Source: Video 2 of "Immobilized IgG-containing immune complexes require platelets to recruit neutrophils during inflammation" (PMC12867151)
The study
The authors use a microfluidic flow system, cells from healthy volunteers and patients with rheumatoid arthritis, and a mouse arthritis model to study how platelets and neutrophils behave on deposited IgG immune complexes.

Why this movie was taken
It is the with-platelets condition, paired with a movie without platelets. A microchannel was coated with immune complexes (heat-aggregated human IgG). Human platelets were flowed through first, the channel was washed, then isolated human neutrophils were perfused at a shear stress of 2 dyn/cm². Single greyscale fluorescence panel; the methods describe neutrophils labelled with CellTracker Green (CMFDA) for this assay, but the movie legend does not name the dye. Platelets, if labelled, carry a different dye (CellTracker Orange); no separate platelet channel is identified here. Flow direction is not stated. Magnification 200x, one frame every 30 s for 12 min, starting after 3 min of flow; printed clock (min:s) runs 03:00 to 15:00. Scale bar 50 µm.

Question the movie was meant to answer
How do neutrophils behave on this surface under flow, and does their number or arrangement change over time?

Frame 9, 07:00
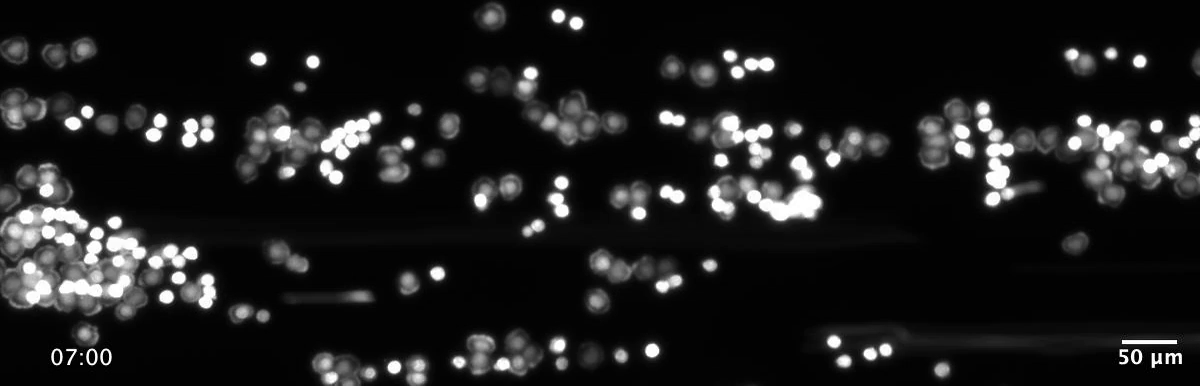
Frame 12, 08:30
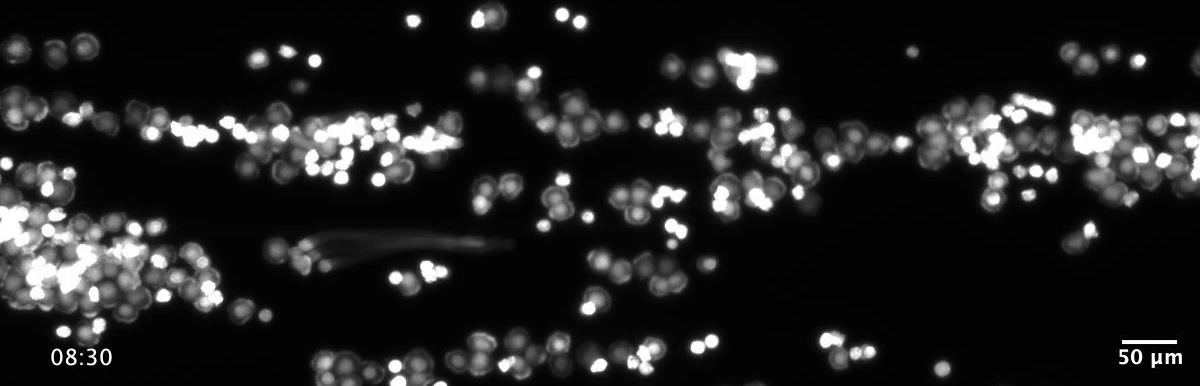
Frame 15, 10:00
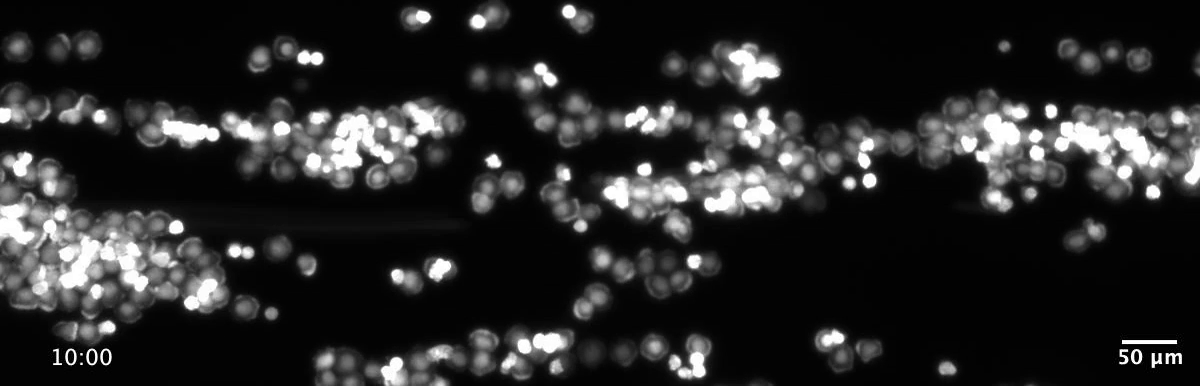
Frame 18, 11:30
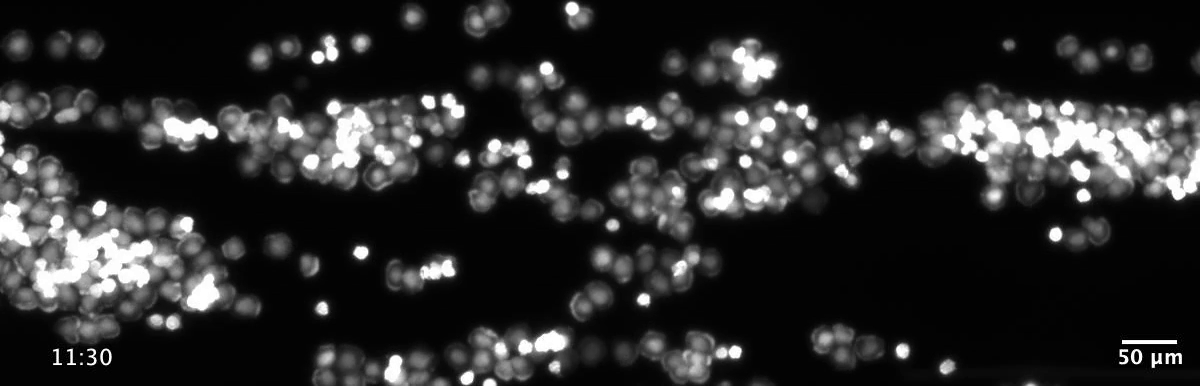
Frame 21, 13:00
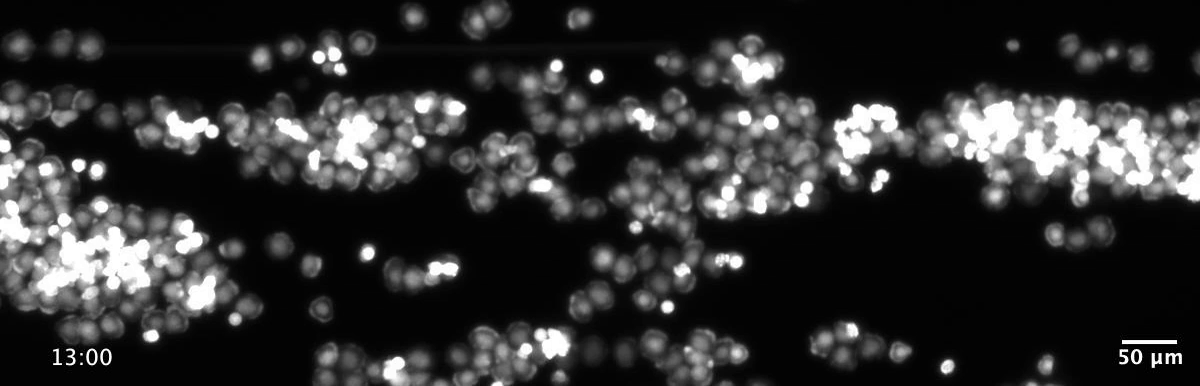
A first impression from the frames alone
Some firmly spread neutrophils never seed a group. Frames: the upper-left trio is spread by 07:00 and stays a trio to 15:00, while anchored cells in the strand below gather dozens of neighbours. Supply is not absent, because at 07:30 streaks of passing cells run along or very near the trio's lane. Inference: being held and spread is not enough to capture passing cells. Something else must differ, such as platelets or IgG around the cell, platelets or L-selectin/PSGL-1 ligands on it, or the height at which cells pass. This cuts against simple secondary capture as the only cause of the strands.

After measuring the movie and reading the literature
One neutrophil trio gathers no lasting neighbours
Three flattened neutrophils at the edge of one movie kept no new neighbours for eight minutes, while three of five small groups along the same edge clearly grew, so the difference may be chance and uneven supply, and nothing here shows that these cells are of a different kind.

What is untested comes first: capture per passing cell near the wall, platelets around the cells, and capture by spread against round cells (script failed). The cause is therefore inferred.

The first reader saw three spread neutrophils at the far upper left stay three while neighbours became clusters, said groups along the top edge behave similarly, and argued that being held and spread is not enough to capture passing cells.

The trio part is right from 07:00. Its registered mask area is flat, 1944 px at 07:00 and 1926 px at 15:00. Earlier, two cells became three by 05:00, with a fourth briefly beside them.

The top-edge part is wrong for three of five measured groups. The pair directly downstream in the trio's lane rises from 728 to 3221 px, about seven or eight cells by eye, and two other groups gain cells. The far-right group gained one small cell at most, and a top-edge pair and a lower doublet gained nothing lasting. Growth thus varies widely, in one movie.

Is capture low for the supply? The top band's anchored area grew by 0.73 and the dense band's by 0.76 at one threshold, but about 0.56 against 0.81 at a higher one, which goes against equal growth. Streak traffic was about 2.4 times lower at the top, with an interval of 0.97-8.5 that just includes equality. Taken at their central values these figures do not require weaker capture per passer; they do not exclude it either. Area also mixes spreading with new cells, and an automatic new-cell estimate was unusable.

The 07:30 streaks used as proof of supply say more. A bright cell lies against the trio's right-hand member at the start of a streak and is absent at 08:00, when a new cell sits within the downstream pair. That suggests a touch, short hold and release; the cells cannot be followed at 30 s. A lower doublet shows a similar temporary pile at 08:30.

The best account is chance, sparse bursty supply and impermanent capture in a group selected after the fact; a rough hand estimate for zero gain is 0.11-0.18. Local platelet gaps remain possible, since Fig 1E shows most adherent neutrophils touching platelets, and so does loss of capture on spreading.

The no-platelet movie has no groups to compare. Fig 1 and Fig S1 plot total adhesion and platelet contact, not group growth; Figs 2-6 were not viewed. The nearest opened paper describes downstream capture of tumour cells by adherent neutrophils. One flat trio does not weaken secondary capture as a cause of the strands.

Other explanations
1. Local lack of platelets or immune complex around the trio (about 15%). For: most adherent neutrophils in the paper contact platelets (Fig 1E); the frame-10 hold was brief. Against: no platelet or IgG channel; a third cell was recruited there by 05:00. 
2. Spread cells lose capture ability while fresh round cells keep it (about 15%). For: in the x 640-810 group the two spread left-hand cells gained almost nothing while new cells piled around fresh round ones. Against: that side is probably also upstream, and new arrests favour the right side, 57 right, 22 left, 42 above or below, from a detector that misses dim spread cells. The direct test failed. 
3. Passing cells ride higher over the trio (about 10%, may overlap with low near-wall supply). Not measurable here. 
4. Field edge: captures left of the trio are unseen; the visible downstream side is empty, so only a partial explanation. Drift, focus and saturation do not explain it: frames were registered and other boxes rise in the same frames.

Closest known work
Nearest opened: PMC3281875 (passages), a side-view flow study stating that moving tumour cells tend to be captured by an adherent neutrophil on its downstream side; same geometry as the right-sided bias here if flow runs left to right (inferred); different passing cell, no seeding against non-seeding comparison. PMC12867151 (source, opened): same assay, platelet dependence and platelet contact, no group growth in the parts read. PMC4569560 (not opened, listing only): model of tumour-cell adhesion to adherent neutrophils. PMC5437312 (open attempt failed; listing only): L-selectin binds PSGL-1 on other leukocytes, basis of secondary capture. Secondary capture itself is established knowledge; my searches did not return its primary papers. Left as new: only that one spread group in one movie stayed flat, which needs no new mechanism.

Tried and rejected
LoG counting lost dim spread cells and was not used for group counts; its side bias is only indicative. First lane-traffic measure was contaminated by halo around clusters, replaced in checks. Automatic new-cell estimate per group gave impossible negative values and was discarded; taken at face value it put 6 of 8 small groups below 0.75 new cells, so it did not support growth. Watershed counts undercount piles, and do not show the growth of the x 640-810 group that area and eye show. First registration script failed. Spread against round capture test failed on a code error. One paper could not be opened.

